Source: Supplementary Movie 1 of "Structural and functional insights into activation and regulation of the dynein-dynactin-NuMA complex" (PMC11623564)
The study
The authors use purified proteins, cryo-electron microscopy and live cell imaging to study how NuMA, a large mitotic protein, interacts with the motor dynein, its cofactor dynactin and microtubules.

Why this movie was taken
It belongs to the cell-free single-molecule tests of NuMA N-terminal fragments. Dynein, dynactin, Lis1 (a dynein regulator) and a human NuMA fragment are mixed with ATP and imaged by TIRF microscopy over taxol-stabilised microtubules fixed to the glass. Microtubules are unlabelled and not visible; only NuMA, tagged with the dye LD555, is shown (grey/white). Four panels, left to right, by NuMA residues: 1-505, 1-705, 1-1699 (includes the long coiled coil), and 1-705 SpM (alanine substitutions in a proposed Spindly motif, a predicted dynactin-binding site). Panels may differ in brightness and background. 0.2 s per frame, 200 frames, clock 00:00 to 00:39 (min:s). Scale bars 10 µm.

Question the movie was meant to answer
How do NuMA spots behave over time in the presence of dynein and dynactin, and does this differ between the four fragments?

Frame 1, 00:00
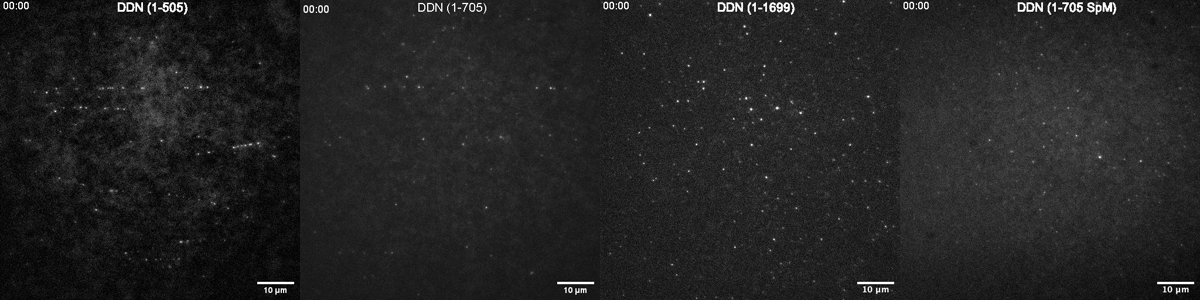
Dynein is a two-headed motor that walks toward microtubule minus ends, but alone it is largely autoinhibited and poorly processive. It becomes a long-distance walker when an activating adaptor, typically a coiled coil, clamps it to dynactin, while Lis1 helps open the inhibited motor. In mitosis, NuMA works with dynein at spindle poles and the cell cortex. The test here is whether NuMA's N-terminal region acts as such an adaptor, how much coiled coil it needs, and whether its proposed Spindly motif, thought to contact dynactin, matters. Only NuMA carries dye, so a spot that travels would report NuMA moving with an active motor complex.

At the start, NuMA 1-505 already decorates microtubules: its spots line up in straight rows, including a dense file of at least six, tracing filaments that are themselves invisible. NuMA 1-705 shows a sparser row of the same kind. The 1-1699 fragment gives many spots, mostly scattered, so some may be stuck to glass rather than bound to microtubules. The Spindly-motif mutant has few, mostly faint spots and no clear row, consistent with weaker recruitment, although panel background differs. One frame cannot separate walking from diffusing or static complexes.

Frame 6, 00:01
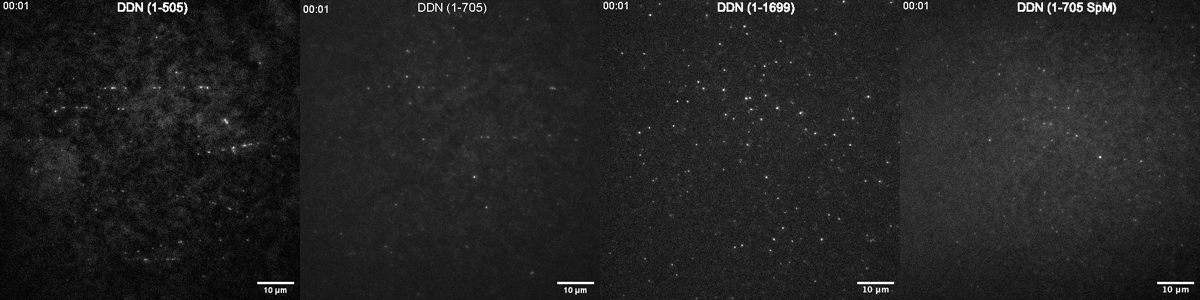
Some NuMA 1-505 is now carried along microtubules. Within rows, several spots advance in the same direction, the clearest by about 3.3 µm in a second in nearly even frame-to-frame steps, while close neighbours on the same filament stay put. Steady one-way displacement suggests active dynein-dynactin-NuMA complexes walking toward the minus end, but polarity is unmarked. This is quick for mammalian dynein: with a NuMA N-terminal fragment, another study measured about 1.9 µm/s at 30 °C (PMC11812572), so a longer track is needed. The static neighbours may be inactive or stalled complexes. Large bright spots away from the rows come and go within a frame or two, probably clumps drifting through the TIRF field.

NuMA 1-705 moves too. On one of its filaments a complex runs about 3.4 µm in this second, and on its longest row another creeps one way at about 0.9 µm/s, so the longer fragment also supports directed transport. A separate bright spot lands and then stays put. The 1-1699 spots mostly hold their positions, with one or two creeping slowly. The Spindly-motif mutant shows mainly persistent, isolated spots and no clear directed motion.

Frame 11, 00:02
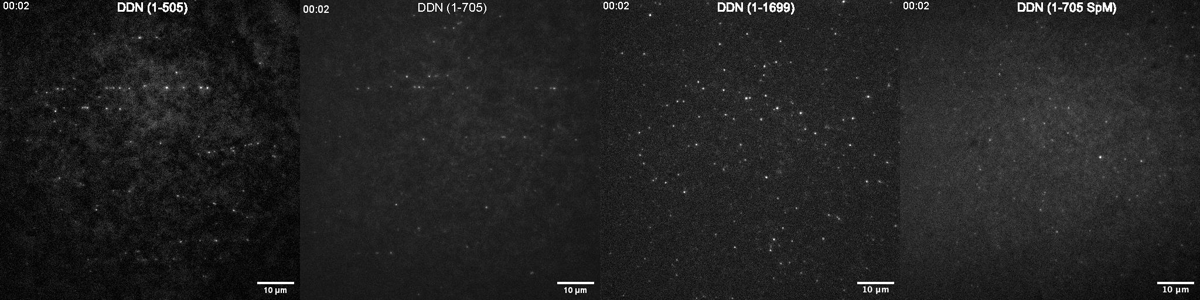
NuMA 1-505 complexes now give stronger evidence of walking. On one filament, a spot closes on its neighbour ahead, and the two become one brighter spot that keeps advancing the same way. The trailing spot covers about 3 µm in a second and the leading one about 2 µm, while others on the same line creep or stay put. This repeated, one-way progress fits active dynein-dynactin-NuMA complexes better than diffusion. The speeds still look high for dynein, and the merger may be two complexes closer together than the microscope can resolve.

On a second filament, spots bunch into a tight file that hardly advances. This could be a hold-up behind a slow or stalled complex; it is not the end of the track, because other complexes sit farther ahead on the same filament.

NuMA 1-705 is transported at the same time. One complex completes a run of about 6.7 µm at 3.5 µm/s before it is lost, and another follows it along the same filament, while the bright landed spot is now gone, so that binding was brief or the dye went dark. The 1-1699 and Spindly-motif-mutant spots mostly hold position.

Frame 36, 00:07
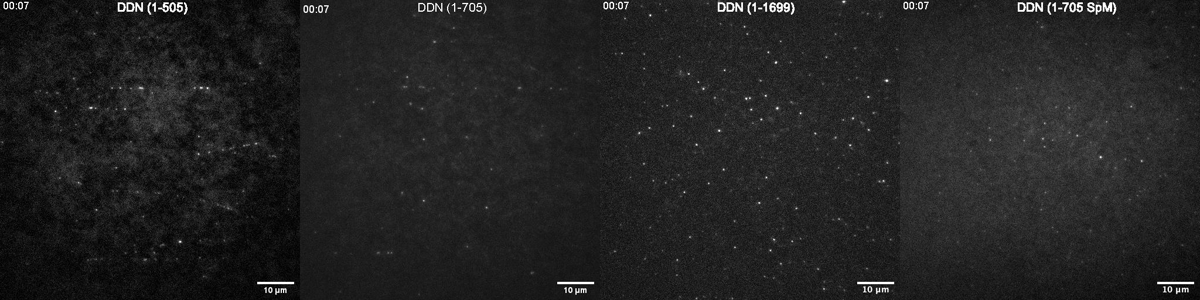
NuMA 1-505 complexes now give long runs that fit active dynein transport. On the most crowded filament, the brightest spot advances about 9 µm in 5 s, near 2 µm/s, and reaches the fixed pair at the far end of the row. Faster ones start behind it: one covers about 11 µm at 2.5 µm/s, and another runs 6 µm at about 3.6 µm/s through slower complexes, while a third only makes 0.8 µm/s. Even progress over many frames means the 2-3 µm/s values are not swapped neighbours. On other filaments the runs go the opposite way, but each filament keeps one direction, as expected of minus-end motors on randomly oriented microtubules.

On the neighbouring filament, a short file tightens into one bright spot that then stops, and a complex arriving from behind at 2.5 µm/s reaches it. Not every bound complex walks freely.

NuMA 1-705 also walks far. On its long row one complex covers about 12 µm at 2.7 µm/s, and on a second filament another runs 8 µm and then stays at the end of its track for a second or so, probably at the minus end. A very bright 1-705 spot appears only briefly. Most 1-1699 spots hold position, although one creeps 3 µm at about 1 µm/s. The Spindly-motif mutant's brightest spot never moves, as expected for a glass-stuck or inactive complex.

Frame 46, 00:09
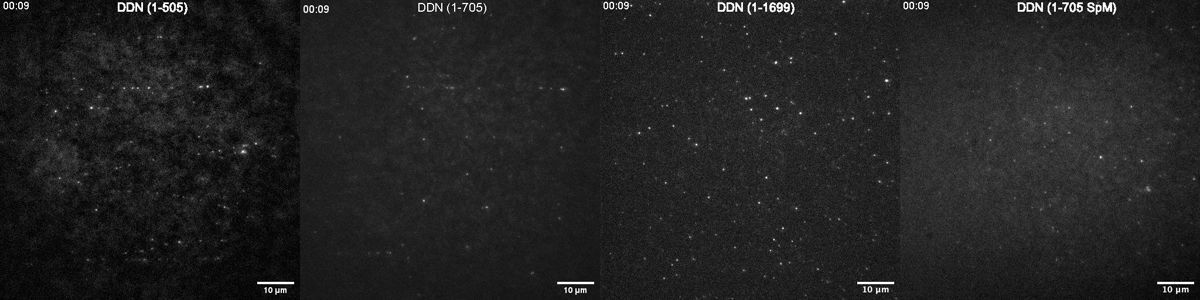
NuMA 1-505 complexes walk at very different speeds on one microtubule. On the most crowded filament, the fast complex keeps going, covering about 8 µm in 2 s (near 4 µm/s) past slower ones and into open track. Two others creep about 1 µm in the same direction, at 0.6-0.7 µm/s, and a spot behind them stays put. Fast walkers, slow walkers and stationary complexes therefore share one track. Complexes carrying two dyneins move faster than those with one in other work (PMC6056235), which could contribute, but NuMA dye cannot report dynein number.

On the neighbouring filament, the bright anchored spot still does not move. Fainter spots briefly bunch behind a stationary spot at the row's leading end, which is gone by 00:09. This fits a hold-up followed by detachment, although bleaching is possible.

On the long NuMA 1-705 row, the earlier runner travels another 6 µm at 3 µm/s and a new one sets off, while a bright spot builds up near the end they are heading for. That is the accumulation expected when walkers reach the end of a track. NuMA 1-1699 now shows its first clear runs, including 6 µm in 1.6 s on one line, among many static spots. The Spindly-motif-mutant spots hold position or flash briefly.

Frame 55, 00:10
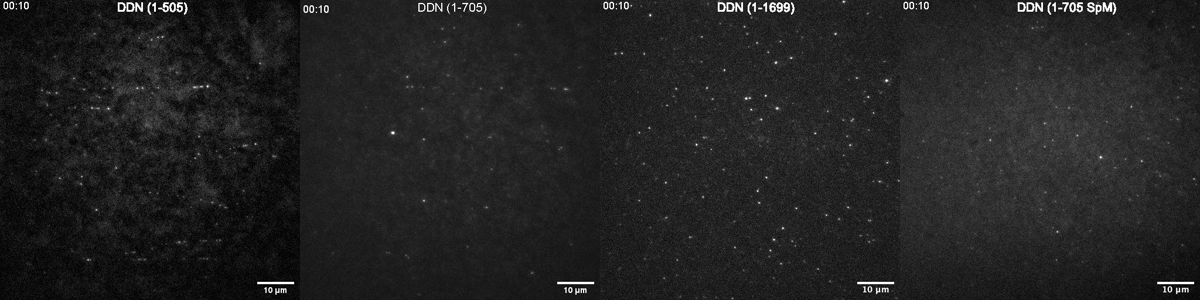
NuMA 1-505 complexes move at distinct paces on one microtubule. On the most crowded filament, a pair advances together by about 1.2 µm, near 0.7 µm/s and without changing its spacing, while a spot behind it stays put. Ahead, the fast complex covers nearly 7 µm in 1.8 s in the same direction, completing a run of more than 20 µm at about 4 µm/s before it joins the leading end. A file of three now sits there, where two sat before, consistent with arrival into a queue.

On the neighbouring filament, the anchored spot remains fixed while fainter spots ahead gather into one bright spot, supporting a renewed hold-up. A nearby bright spot disappears abruptly, by detachment or bleaching.

NuMA 1-705 matches this behaviour: one complex on its long row runs 7.8 µm at about 4.2 µm/s until it is lost, and others keep arriving at the bright far end. A separate bright spot appears suddenly, probably a clump. Some 1-1699 complexes continue to run along lines while most stay put. In the Spindly-motif mutant one transient spot is lost while the brightest stays still.

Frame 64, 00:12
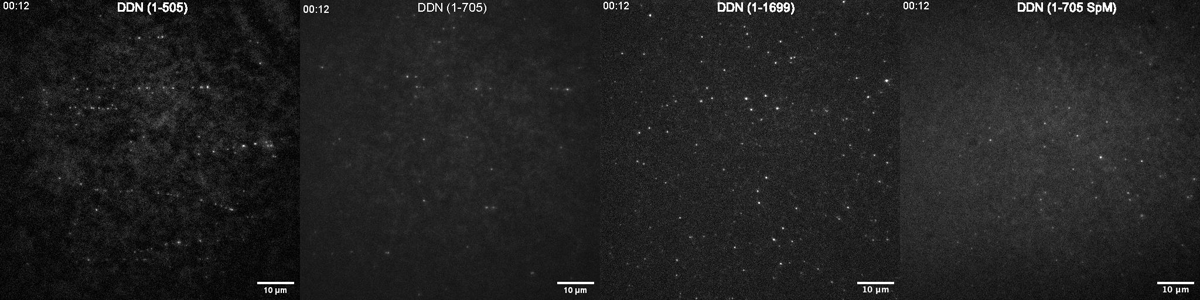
NuMA 1-505 complexes are now leaving the bunch on the neighbouring filament. At its leading end, one spot separates from the bright cluster and advances about 2 µm in 1.2 s, in the usual direction, while the rest stay put. The hold-up was therefore partial and reversible. Behind it, another complex sets off and covers about 3 µm in a second, so the row fills in from about four clear spots to eight or nine partly by walking, though landing or return to focus may add some. Several keep fixed positions, so this longer file still mixes mobile and stalled complexes.

On the most crowded filament, three spots walk at different rates: the foremost at roughly 0.7-0.9 µm/s, the next a little slower, and the last barely at all. The pair I described as keeping its spacing has now spread apart, as expected of independent motors.

On the long NuMA 1-705 row, a complex that had crept at about 0.5 µm/s speeds up to about 1.5 µm/s, so pace can change within one run. The bright 1-705 spot off the rows shifts slightly and vanishes, more like a loose clump than a walker. NuMA 1-1699 includes at least one complex walking along its line at nearly 2 µm/s among static spots, and the mutant gains only isolated faint ones.

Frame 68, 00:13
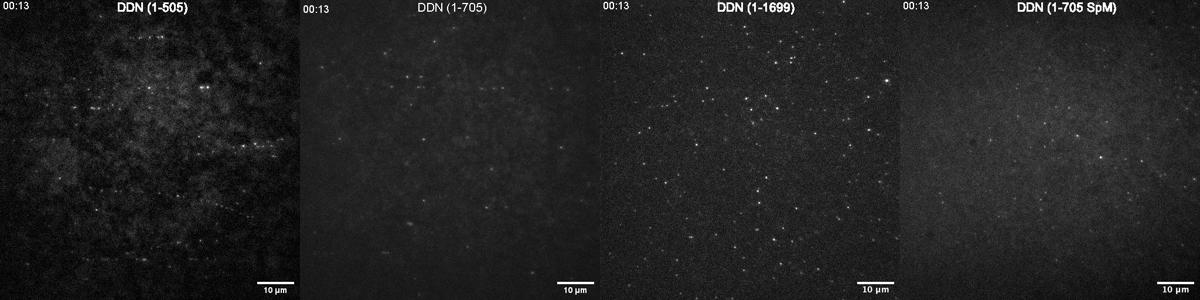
NuMA 1-505 complexes walk at different rates on the same tracks, while others stand still. On the long filament ending in two bright spots, one complex advances about 0.5 µm and another about 1 µm in 0.8 s, or roughly 0.7 and 1.3 µm/s, while the one behind does not move. A third, which has been running through the open stretch ahead at about 3.8 µm/s since just before 00:12, reaches the rear bright spot and stops there, leaving an elongated bright cluster behind the fixed end spot. This again fits queuing.

On the filament beside it, the foremost complex pulls about 1 µm ahead at around 1 µm/s, while a fast complex from the rear catches up with a fixed one and the two merge into one bright spot. The fixed complexes do not use the free track ahead, so some may be inactive or held rather than jammed.

On the long NuMA 1-705 row, a slow complex that has walked steadily since the start, about 9 µm at 0.7 µm/s, arrives beside fixed complexes, and the bright spot at the far end disappears, by detachment or bleaching. One 1-1699 complex keeps walking toward a point along its line. The Spindly-motif mutant shows no directed movement.

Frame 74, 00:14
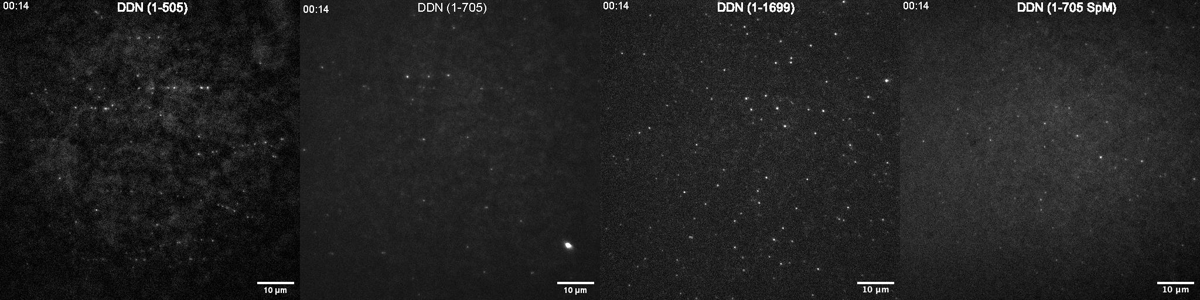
A fast NuMA 1-505 complex now runs past stationary ones on the filament beside the most crowded one. The bright bunch there loosens into a file as this complex emerges from it, advances about 3.6 µm in 1.2 s in the usual direction, and brightens a second fixed spot as it meets it. That is about 3 µm/s, while the fixed complexes it passes stay in place. The bunching therefore comes from a walker crossing anchored complexes rather than from stuck ones all setting off.

On the most crowded filament, the foremost of the slow walkers comes to a halt in the open stretch ahead, and a second spot appears about 1.4 µm beyond it within one frame. The second is better explained by landing than by stepping. The two end spots hold. On a third filament, the leading spot disappears abruptly, by detachment or bleaching, and its neighbour does not fill the gap.

NuMA 1-705 shows a short row in which one complex walks at about 1.5 µm/s and a faster one sets off behind it, plus a very bright, probably clumped spot. One 1-1699 complex runs along a gently curved path at about 4 µm/s, as on a bent microtubule. The Spindly-motif mutant shows no clear runs.

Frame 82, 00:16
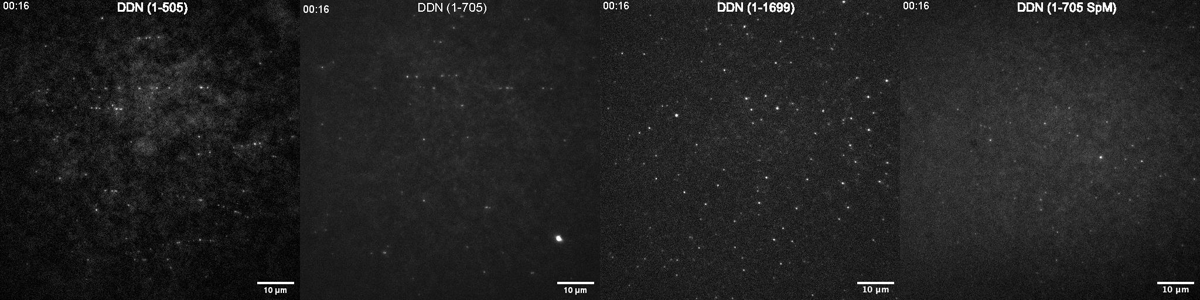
NuMA 1-505 complexes on the filament beside the most crowded one keep travelling, and the bright bunch breaks into a file as it goes. Its members advance about 4 µm in 1.6 s in the usual direction, near 2.6 µm/s, and pass the fixed spots. One of these lies slightly off the line and cannot block them. A pair behind stays put, even with open track ahead.

On the most crowded filament, a new complex sets off at the rear and covers about 5 µm in 1.4 s, near 3.5 µm/s, toward slower ones. Ahead of it, one walks 1.1-1.4 µm (0.7-0.9 µm/s), while its rear neighbour does not move. The complex that landed at the front disappears, by detachment or bleaching, and the one that halted there stays.

The NuMA 1-705 row fills with walkers: one advances 5.3 µm in 1.6 s, about 3.4 µm/s, closing on a slower complex ahead. The very bright clump drifts off-axis. NuMA 1-1699 again has a fast runner, and a second complex that has walked about 11 µm stops and stays at one point, probably the end of its track. In the Spindly-motif mutant, one spot jitters back and forth along a short line, as expected of diffusion on a microtubule rather than stepping.

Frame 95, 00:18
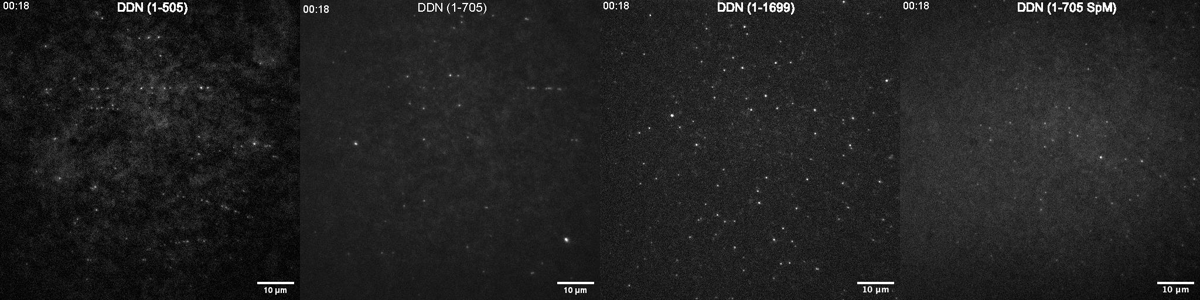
NuMA 1-505 complexes on the most crowded filament can pass static ones. The fast complex runs up to the long-stationary complex, merges with it into a bright spot, then emerges ahead at nearly the same speed, covering about 9 µm in 2.6 s (about 3.6 µm/s) while the stationary one stays behind. The unchanged pace before and after makes overtaking more likely than swapped identities; a microtubule offers parallel protofilaments. Farther ahead, two slower complexes advance 2-3 µm at about 1-1.5 µm/s and bunch behind the halted one. The end pair and the third filament's complexes hardly move.

On the neighbouring filament, the bright walkers reach the row's leading end and stop, then are lost, by detachment or bleaching, leaving a faint row.

NuMA 1-705 gives a clear group of runs. The foremost has covered about 15 µm at 3.4 µm/s and passes the slower complex, with two or three more alongside, so the row shifts one way because its members walk. The fast 1-1699 complex continues until it is lost, and the one parked at its track end stays. The Spindly-motif mutant still shows one spot wandering along a line but no clear run.

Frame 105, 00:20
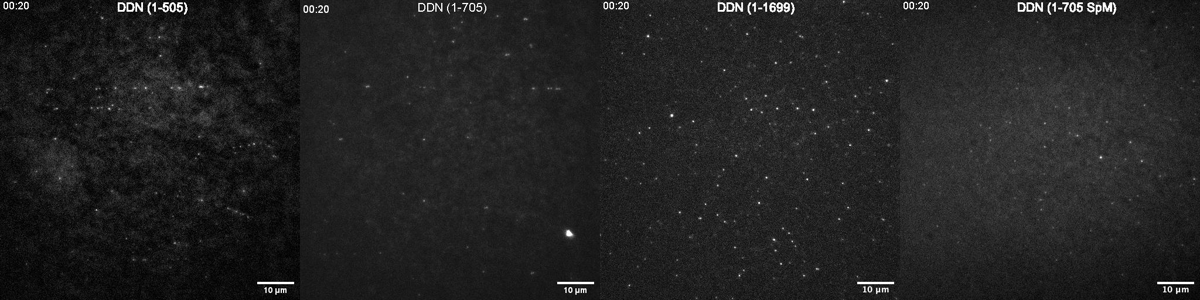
NuMA 1-505 complexes keep walking along the most crowded filament, and a halted complex does not block faster traffic. Slower complexes advance in the usual direction at about 0.5-1 µm/s, as expected of dynein. Ahead, the fast complex runs about 7 µm in 2 s, merges with the bunch around the halted one, and comes out in front by roughly 2 µm, leaving slower members behind. This is the second group it has crossed without slowing much.

On the neighbouring filament, the faded row returns with its rear complexes in the same places, so defocus or fluctuating signal explains that fading better than detachment of these complexes. Brightness shifts forward past them as a walker passes at about 2 µm/s.

The leading NuMA 1-705 runner covers another 6-7 µm and nears the end of its row, about 22 µm from where it started, and others arrive beside it. The growing bright clump off the rows is probably aggregated protein. Several 1-1699 spots now line up, suggesting microtubule binding, and one begins to creep. In the Spindly-motif mutant, one spot now moves steadily one way, about 4-5 µm in 1.2 s, its first clear directed run; the wandering one keeps reversing.

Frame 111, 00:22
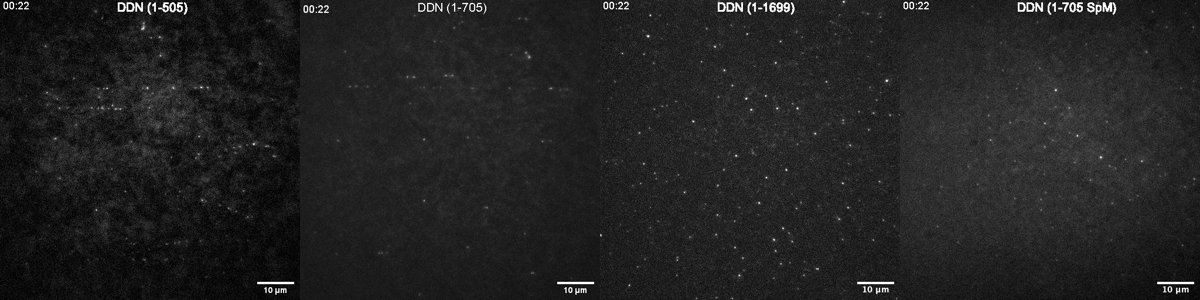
NuMA 1-505 completes its longest fast run so far. On the most crowded filament, the complex that crossed two groups of slower ones now advances in open track in nearly even increments, about 4-5 µm in 1.2 s, and closes on the two stationary complexes at the front. Its whole run spans about 27 µm at close to 4 µm/s. Even, one-way steps argue against diffusion, but the speed exceeds usual mammalian dynein rates and remains unexplained. Two complexes behind it only creep, at about 0.3 µm/s. Farther back, one of a close pair sets off while its partner hardly moves, so complexes advance independently.

The neighbouring row fills in between fixed complexes, partly as walkers cross it.

NuMA 1-705 walks on several filaments at once, with complexes covering several micrometres at 2-4 µm/s; its bright clump vanishes, as expected of drifting aggregate. Two 1-1699 complexes start clear runs on separate lines, at about 3 and 4 µm/s, among many static spots. In the Spindly-motif mutant, the one moving spot adds about 4 µm in the same direction at 3.5 µm/s, so the mutation has not abolished transport completely.

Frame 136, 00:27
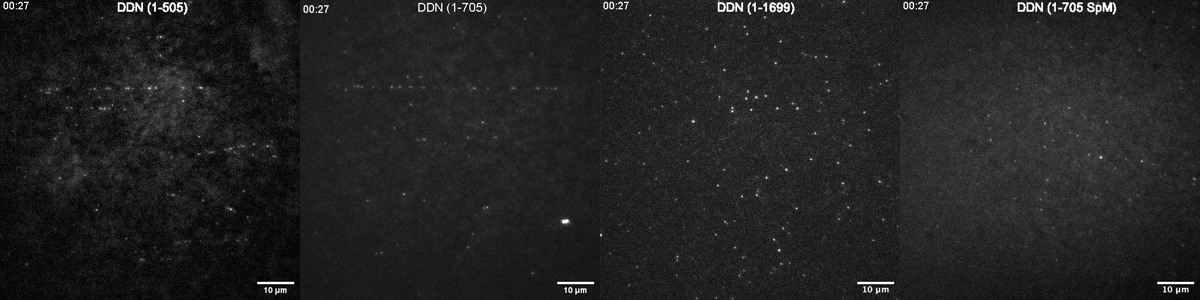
NuMA 1-505 complexes can sustain slow, steady transport, not just pauses and bursts. On the most crowded filament, two complexes about 7 µm apart each advance 2-3 µm in 5 s without visibly stalling, near 0.4-0.5 µm/s. These are the two that crept earlier. Another, behind them, covers about 7 µm in 4.2 s, near 1.8 µm/s, before I lose it. Motors on one microtubule therefore differ persistently in speed, perhaps through different dynein number or activation state, which NuMA dye cannot report. The bright front complex never moves.

On the third filament, a faint complex closes on the bright stationary one and merges with it. The neighbouring row still fluctuates around fixed complexes as walkers cross it.

NuMA 1-705 now decorates a line over 50 µm long, and it fills in by walking. One complex crosses most of the rear half at 3 µm/s, others ahead run 9 µm or more at 3-4 µm/s, and several creep below 1 µm/s, all one way. Two 1-1699 complexes run 10-15 µm along their lines at about 3-3.5 µm/s. The Spindly-motif mutant remains sparse: its runner stops, stays about 3 s and is lost, and its wandering spot still reverses.

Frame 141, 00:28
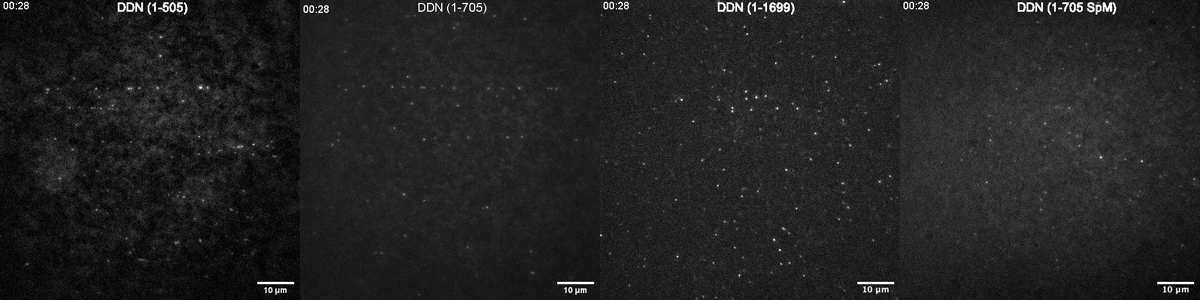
NuMA 1-505 complexes keep changing behaviour one by one on the most crowded filament. Near a newly arrived bright complex, a second emerges and advances about 1.5 µm in the last 0.4 s, while the bright one hardly moves. That approaches the earlier 3.5-4 µm/s runs, but two frame-to-frame displacements cannot exclude brief diffusion. Farther ahead, another complex creeps about 0.6 µm in 1 s. Its close neighbour behind and an isolated complex ahead both vanish without visibly travelling, which suggests detachment or bleaching. At the front, the bright bunch holds still, and a companion about 1.7 µm beyond it becomes clear and stays put.

On the third filament, the bright complex remains static.

The long NuMA 1-705 row thins as its walkers finish. One that has covered nearly 20 µm at 3 µm/s reaches fixed complexes partway along, and another running at 4 µm/s disappears in mid-track, by detachment or bleaching, while static sites persist. Its huge aggregate is gone. One 1-1699 complex keeps running at about 3.5 µm/s. The Spindly-motif mutant shows only the wandering spot and static ones in these frames.

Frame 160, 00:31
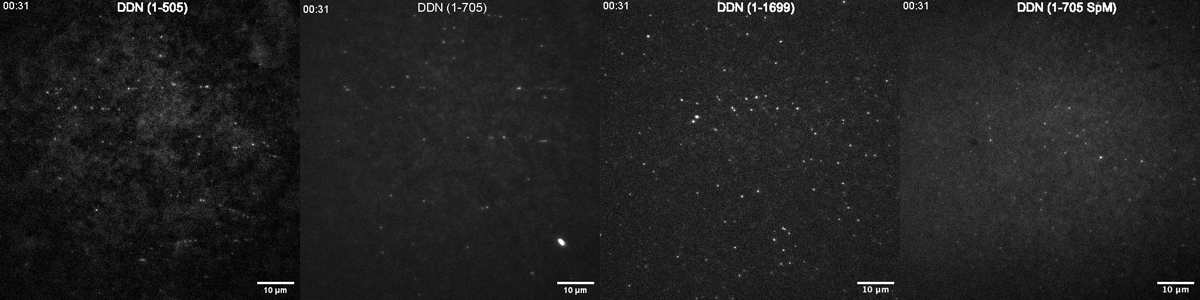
NuMA 1-505 shows another fast run on the most crowded filament. One complex covers about 8 µm in 2.2 s, in similar steps and in the usual direction, near 3.8 µm/s, until it merges with a slower complex ahead. That slower one keeps creeping at about 0.3 µm/s, a tenfold difference on the same track. A fainter spot then leaves it at about the same fast pace and is soon lost, so overtaking is likely. A bright complex behind never moves and gains a static companion. At the front, most of the bright signal shifts about 1.7 µm from the rear fixed site to the leading one, passing through a brief file of three. A long-held complex has probably stepped on, although a new arrival is possible.

On the neighbouring filament, the crowded file thins to four or so complexes at repeatedly occupied positions; one of them is a slow walker that has now halted.

On the long NuMA 1-705 row, one complex finishes a run of nearly 20 µm at about 3.8 µm/s, and on another filament one creeps at 1 µm/s. Another aggregate drifts in. A 1-1699 complex continues to about 18 µm before stopping, and a bright pair appears abruptly, by landing or as a clump. In the Spindly-motif mutant one faint spot drifts about 3 µm one way at 1-1.5 µm/s; its brightest stays fixed.

